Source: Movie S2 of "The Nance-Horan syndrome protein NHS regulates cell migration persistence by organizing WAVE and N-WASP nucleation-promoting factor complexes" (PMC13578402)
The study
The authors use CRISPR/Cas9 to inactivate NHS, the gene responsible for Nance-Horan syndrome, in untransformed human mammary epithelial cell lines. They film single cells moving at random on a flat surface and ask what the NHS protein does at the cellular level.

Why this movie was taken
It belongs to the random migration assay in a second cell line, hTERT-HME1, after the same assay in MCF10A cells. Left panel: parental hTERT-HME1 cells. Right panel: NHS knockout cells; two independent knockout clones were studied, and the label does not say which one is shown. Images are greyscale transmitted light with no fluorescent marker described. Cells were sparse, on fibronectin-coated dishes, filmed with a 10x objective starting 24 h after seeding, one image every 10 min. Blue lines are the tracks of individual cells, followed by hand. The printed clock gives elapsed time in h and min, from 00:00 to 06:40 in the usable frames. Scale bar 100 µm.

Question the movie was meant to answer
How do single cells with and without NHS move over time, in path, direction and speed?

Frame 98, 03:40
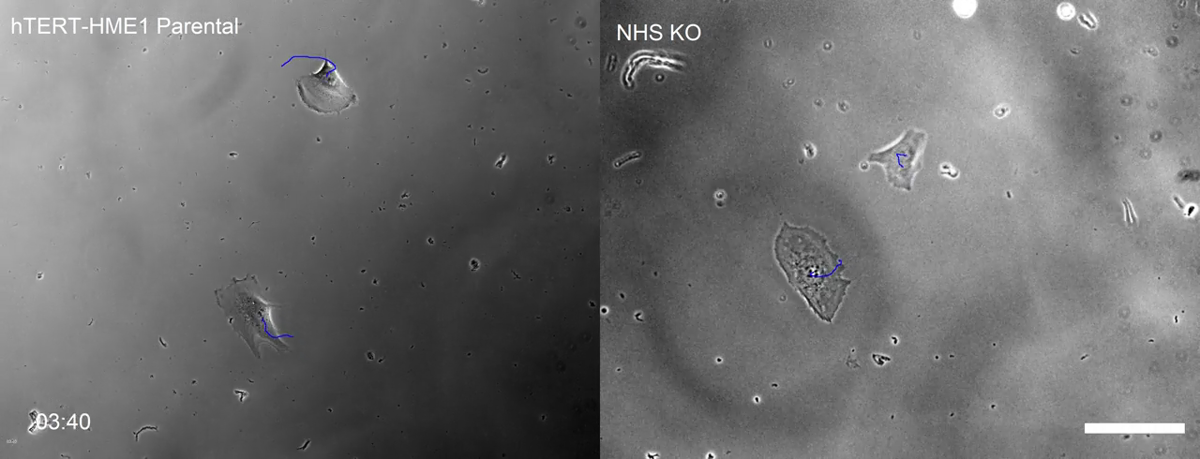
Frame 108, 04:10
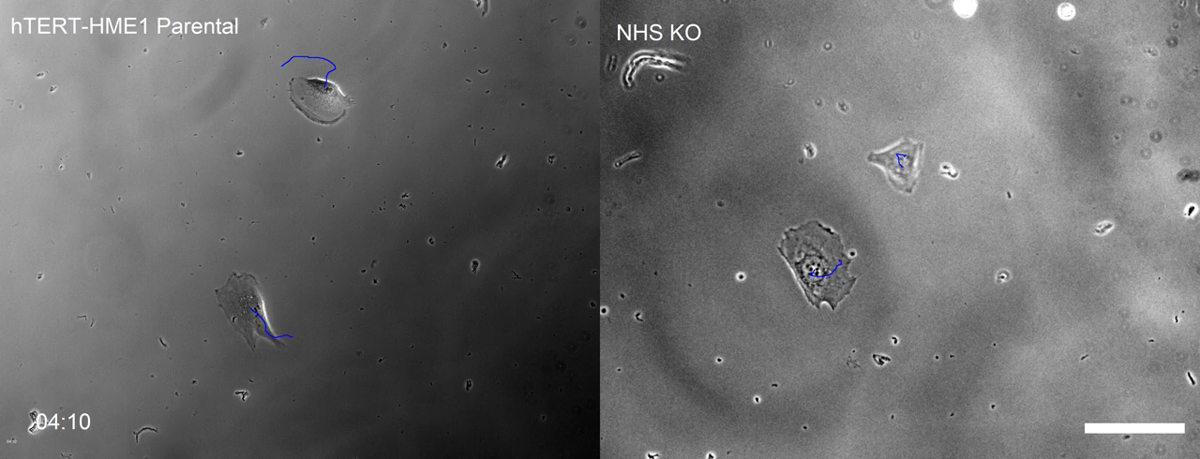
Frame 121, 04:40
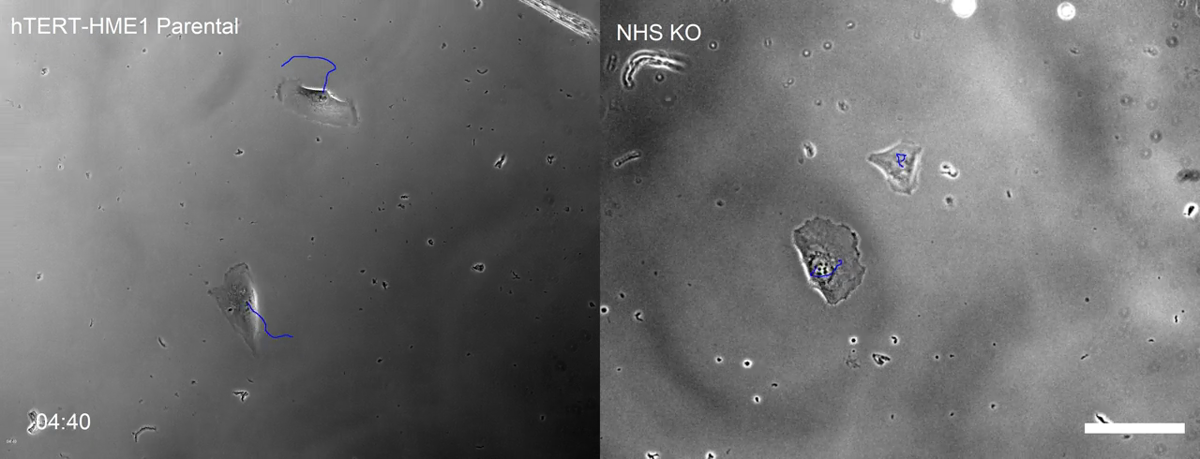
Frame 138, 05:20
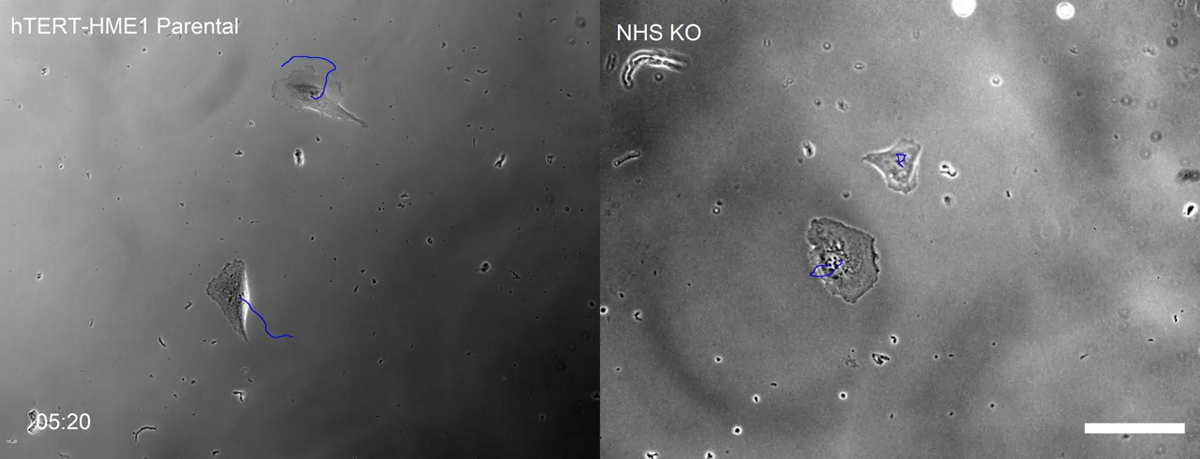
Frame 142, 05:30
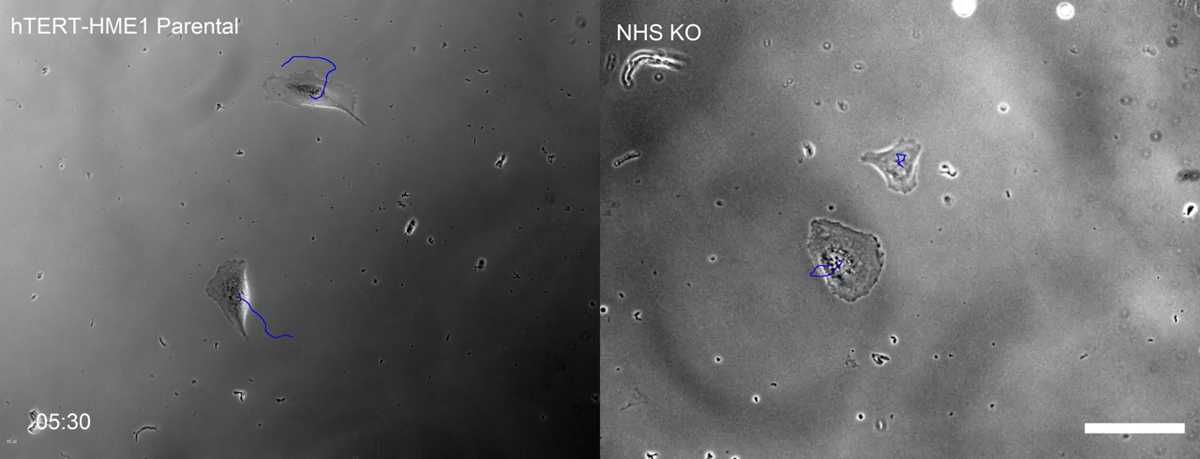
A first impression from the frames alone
The cell reverses as run, stall, reverse run, not as random wandering. In the frames the nuclear region makes a fairly direct outbound run until about 03:00, stays almost still for over an hour while the margins change, then makes a second direct run back past its start. Net displacement is low mainly because the two runs cancel, not because each step is erratic. One displacement-to-path ratio cannot separate a cell that forgets its direction from one that holds a direction and then swaps poles. My inference is that any NHS effect could lie in the rate of pole swapping, meaning the lifetime of a front, rather than in steering. It is one cell, and the upper parental cell also switched fronts.

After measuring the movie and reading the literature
Knockout cell turns back; some controls also do
One mammary cell lacking the NHS gene crawled out, let its front fade, pushed out on a nearly opposite side and crawled back with its nucleus following late; one cell with NHS restored makes an equally sharp turn, and too few cells were filmed to say whether losing NHS makes this more common.

What could not be tested comes first. The claim that NHS acts on the rate of front swapping needs many tracks of both clones and rescue cells; the movies give ten chosen cells, and Fig. 1B could not be opened. The event below is one reversal in one hTERT-HME1 knockout cell.

That cell does turn back, and its low net displacement is mostly two runs cancelling. The authors' track, a nuclear proxy and the outline agree. The nucleus goes 26 µm out in 0:20-2:30, moves 6 µm in two hours, and returns 35 µm by 6:40, about 160° from the first heading. Drift is at most 3 px. Against this reading, two of three excursion tests do not beat a memoryless null, and ordinary persistent wandering is not excluded.

Two parts of the description change. First, the outline is slow for only about half an hour near 2:50; the nucleus waits until about 4:20-4:30. The outline leads by 30-50 min at best correlation. I tested whether this is general: it is not, the lag being 0-10 min in 6 of 6 MCF10A cells. Second, the swap is not clean. The old front turns, fades at about 2:55, and protrusion restarts on the right; two separate sectors protrude at 2:45. A 60-min window instead shows one continuous swing, so exchange and steering are mixed. A similar fade-and-turn appears in one MCF10A knockout cell, making 2 of 4 cells with mostly clean outlines.

Is it a knockout trait? Turns of at least 150° with both arms at least 20 µm occur in 3 of 4 knockout cells, 1 of 2 cells with NHS restored and 0 of 4 parental cells. That leans toward the reader. But the restored cell turns as sharply, a parental cell qualifies if shorter arms are allowed, and the paper's own result, shorter persistence at unchanged speed, predicts more turning back without a special swapping defect. The cause stays untested.

The paper measures how long direction is held by autocorrelation, not by a displacement ratio, so that criticism misses. That a positive exponential cannot describe the negative autocorrelation of a reversing cell is my inference. The nearest known work is run / re-orient / run motion of MCF-10A cells; loss of the front and regrowth opposite over about 100 min is known in confined breast cancer cells. What is left is one more example, with outline and nucleus timed separately.

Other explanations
1) Fast continuous swing of one front. FOR: 60-min window; MCF10A KO cells trace loops. AGAINST: two separate protruding sectors at 2:45 and strength near zero. About 25% as sole account. The '272° one-handed' centroid turning depends on how the near-opposite jump is unwrapped.
2) Memoryless wandering that happened to cancel. FOR: two of three excursion tests do not beat the null (p 0.50, 0.25). AGAINST: centroid p 0.024, lag-1 0.68, straight arms. About 10%. An ordinary persistent random walk is not excluded.
3) Drift, focus or tracking artefact. Debris within 3 px, three trackers agree, reversal precedes focus loss. About 2%.
4) Specific to NHS loss. FOR, and against my reading: turns of 150° or more with both arms at least 20 µm occur in 3 of 4 KO cells (KO_big, KO1, KO2), 1 of 2 re-expressing (R1), 0 of 4 parental. AGAINST: R1 turns 179-180° with arms up to 42 and 58 µm (seen); with a 10 µm arm limit, parental P_up also qualifies (178°, arms 21 and 14) and its autocorrelation falls to -0.84 (KO_big -0.86). P_lo's 179° is extraction jitter and not counted. Cells were picked for display and shorter persistence alone predicts more turning back, so these counts cannot decide.

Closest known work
NEAREST: PMC2835765 (opened): MCF-10A nuclear tracks alternate directional and re-orientation flights; direction changes between directional flights are 'non-instantaneous'. Same: mammary epithelial cells on 2D, run / reorient / run. Left as new: one NHS KO hTERT-HME1 example with outline and nucleus timed separately; nothing about cause.
PMC7153896 (opened): MDA-MB-231 on short lanes lose the front, then a new lamellipodium forms at the opposite end; about 100 min. Same sequence and time scale; confinement forces it there.
PMC4886529 (opened): MDA-MB-436 on ring lanes alternate run and rest states, with spontaneous reversals. Its text also notes nuclear position within the cell can differ from cell displacement.
PMC10272187 (opened in passages): NHSL1 WAVE Shell Complex and persistence in MCF10A; persistence as the time a direction is maintained. No reversal found in the passages read.
PMC8478917 and PMC11871229 (abstract openings only): NHSL1 and lamellipodia stability; Nhsl1b in zebrafish.

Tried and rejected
Blue-track extraction failed for P_lo, KO_sm, R1 and for P_lo, R2, late KO_big; redone. P_lo still jitters late, so its 179° is discarded; KO_sm (13 µm excursion) is too small for turn angles. Edge test extended to 8 cells: overlays show the outline following the drawn track in P1, R1 and R2 and taking in debris in some P_up frames, so their front strengths are not used; KO1 is partly cut by the panel border. Rejected: drift; whole-cell stall; pure 180° flip. Withdrawn from my first draft: that nuclear tracks lag the front in general (0 of 6 MCF10A cells), that KO specificity is rejected (counts lean toward KO), and an after-turn rotation of 80° (about 115°). Searches found no paper on NHS and reversal rate; weak evidence of absence.

